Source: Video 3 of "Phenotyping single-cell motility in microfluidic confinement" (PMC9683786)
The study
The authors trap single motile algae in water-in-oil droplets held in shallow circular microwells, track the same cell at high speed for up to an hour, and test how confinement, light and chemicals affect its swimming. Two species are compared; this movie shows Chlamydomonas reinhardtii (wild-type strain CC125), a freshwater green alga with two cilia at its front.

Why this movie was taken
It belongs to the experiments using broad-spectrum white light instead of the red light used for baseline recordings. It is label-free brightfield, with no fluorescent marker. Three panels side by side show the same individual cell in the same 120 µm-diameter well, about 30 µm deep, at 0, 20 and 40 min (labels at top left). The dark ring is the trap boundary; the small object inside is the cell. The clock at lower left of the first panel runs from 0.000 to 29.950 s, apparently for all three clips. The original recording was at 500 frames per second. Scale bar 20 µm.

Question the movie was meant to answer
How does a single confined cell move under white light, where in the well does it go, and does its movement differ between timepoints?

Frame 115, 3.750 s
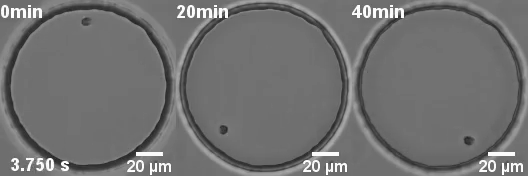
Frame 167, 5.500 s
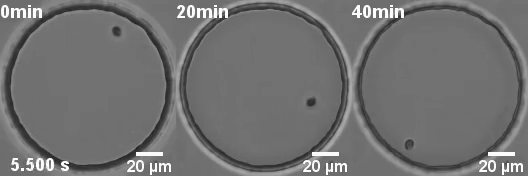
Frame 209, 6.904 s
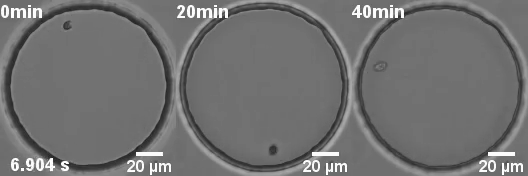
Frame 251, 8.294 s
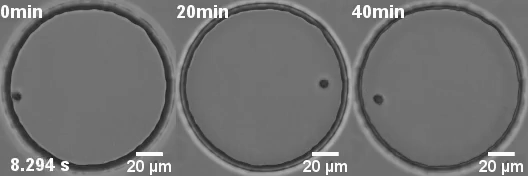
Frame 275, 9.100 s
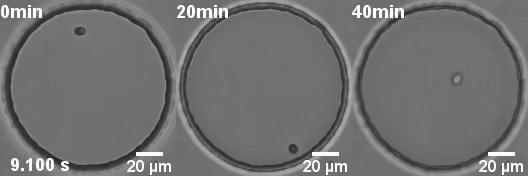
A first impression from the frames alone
Depth appears to oscillate about once per lap, locked to one side of the well, as if the orbit were tilted. Seen: in the contact sheets the circling cell is usually pale or grey on one half of its orbit (4.21, 5.95, 7.70, 10.21, 11.95, 13.70, 15.35, 18.75, 20.50, 22.21, 28.21, 29.95 s) and dark on the opposite half (5.10, 6.77, 8.29, 11.10, 12.75, 14.50, 17.95, 19.70, 27.50, 29.10 s). Exceptions include pale at 3.35 and 25.70 s on the usually dark side, and dark at 13.55, 17.10 and 26.50 s on the usually pale side. The pale sector seems to shift from one end of that side to the other between about 6-12 s and 18-22 s. The 40 min clip shows no obvious lock. The notes treated these changes as unstructured depth excursions. Inference: the cell may follow a tilted, slowly precessing orbit between floor and ceiling, which would be a three-dimensional wall-guided state. A tilted well or focal plane could also give a fixed lock. The sheets sample only slightly more than twice per lap, so the apparent drift may be stroboscopic.

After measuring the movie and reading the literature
Circling alga changes depth; no lasting tilted orbit
In one 30-second clip of one alga circling its well, the cell went in and out of focus every second or two; this favoured one side of the well for about the first 12-16 seconds only, so the clip does not show a lasting tilted orbit.

Two limits come first. Height was never calibrated, so depth is inferred from contrast. And every statement about the lock rests on one 30 s clip of one cell.

As this Chlamydomonas runs clockwise around its droplet at about 160 um/s, its image alternates between a dark body with a bright rim and a pale body with a dark halo. The first reader suggested one depth cycle per lap, locked to one side and slowly precessing, as if the orbit were tilted.

The switching is real. The same graded dark-to-pale profiles occur in 3 of 3 clips and look like defocus, so height change is likely. Slow swings also occur in 3 of 4 red-light wells of Video 1.

A lasting lock was not found. Across 15 laps azimuth explains about 4% of contrast variance, within the surrogate range; allowing slow precession gives p 0.82. Injected locks carrying 20% of variance were caught in 99% (fixed) and 84% (precessing) of trials; weaker ones could be missed. The 17 pale episodes begin at scattered azimuths.

One piece counts for the reader. From about 3.7 to 15.6 s the cell was paler at lower right, surviving a scan over windows (p about 0.004) and surrogates from the early segment alone (p 0.003). Eight of 9 early pale episodes centred on that half, against 3 of 6 later. Caution: a time-reversed track, a meaningless pairing, scores nearly as high (4.87 against 5.85). Sparse sheet frames also exaggerated the asymmetry (45 versus 12% pale, against 49 versus 32%).

A tilted well or focal plane should persist, but the bias is gone after 16 s. The sector darkest at 0 min is pale at 40 min, though these sector tests were post hoc (p 0.010 and 0.044) and focus may have been reset. No other main clip or scanned Video 1 panel shows a windowed lock. Rolling at 1-2 Hz is known and could contribute; it was not resolvable here.

The best reading is ordinary: this cell wanders up and down in a 30 um deep droplet while following the side wall. A brief tilted loop of six to eight laps is not excluded. The source paper's passages and opened figures, including the white-light Figure 4 and its supplement, treat swimming as planar and plot no depth. The modest lesson is that projected tracks may miss some motion; the lasting tilted, precessing orbit is not supported.

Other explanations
1. Tilted, slowly precessing orbit for the whole clip (about 3%). For: early bias; some single laps fit one harmonic well (R2 up to 0.92). Against: precession p 0.82 with 84-97% power at 20-30% of variance; per-lap phases scatter after 16 s (R 0.23, 7 laps).
2. Real but transient tilted orbit, about 6-8 laps (about 17%). For: scan-corrected p about 0.004; 8 of 9 pale episodes on one side. Against: 24% of contrast variance; one episode, one cell; reversed-track control scores 4.87 against 5.85; no repeat.
3. Tilted well or focal plane (about 3%). For: would give a fixed phase; 0 min 90-150 deg sector is dark (p 0.010). Against: bias gone in the same clip after 16 s; the same sector is pale at 40 min (+17 levels, p 0.044). Both sector tests are post hoc and uncorrected, and focus may have been reset between clips.
4. Body roll or orientation altering the lens effect (about 10% as main cause; may contribute). For: roll at 1-2 Hz is known (PMC7617974). Against: irregular swings with long dark stretches at about 8-10 and 16-18 s; defocus-like halo. Not directly tested: roll cannot be resolved at this pixel size.
5. Sparse sheet sampling: exaggerates the left/right contrast the reader saw.
Rivals can co-occur, so values need not sum to 1.

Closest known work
Nearest opened: PMC9683786 (source, passages and figures): same cell, clockwise wall circling in white light, treated as planar; not there: contrast or depth along the lap. PMC8758135 (opened passages): C. reinhardtii in 30 um versus 10 um chambers; at 30 um weakly confined, cells spin about their axis and the beat leaves the image plane; no circular well, no depth-versus-azimuth in passages read. PMC7617974 (opened passages): 1-2 Hz roll and helical swimming; a model superhelix has radius about 5.9 um and pitch about 95; free swimming. PMC4876399 (abstract only): sperm in corners versus walls. Searches for curvature-guided, probability-flux and surface-hopping Chlamydomonas work did not return those papers, so they were not checked. Left as new: only the measured contrast swings of a wall-circling cell, and one brief unexplained one-sided run.

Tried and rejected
First passes of 0 min tracking caught the running clock (false azimuths near 255 and 243 deg); replaced in a check. Null: fixed harmonic, slow and any precession, arbitrary cycles per lap. Contrast hardly relates to radius (r -0.16) or in-plane speed (dark 166, pale 169 um/s) at 0 min. Per-lap phase concentration over all 15 laps (R 0.35, p 0.13) and median per-lap fit (R2 0.55 versus 0.45 in surrogates, p 0.12) are not significant. Rayleigh p 0.008 for laps 0-7 is post hoc and not relied on. Raw window scores in slow signals can be as high without meaning (Video 1 60 um well: 5.59, p 0.93).

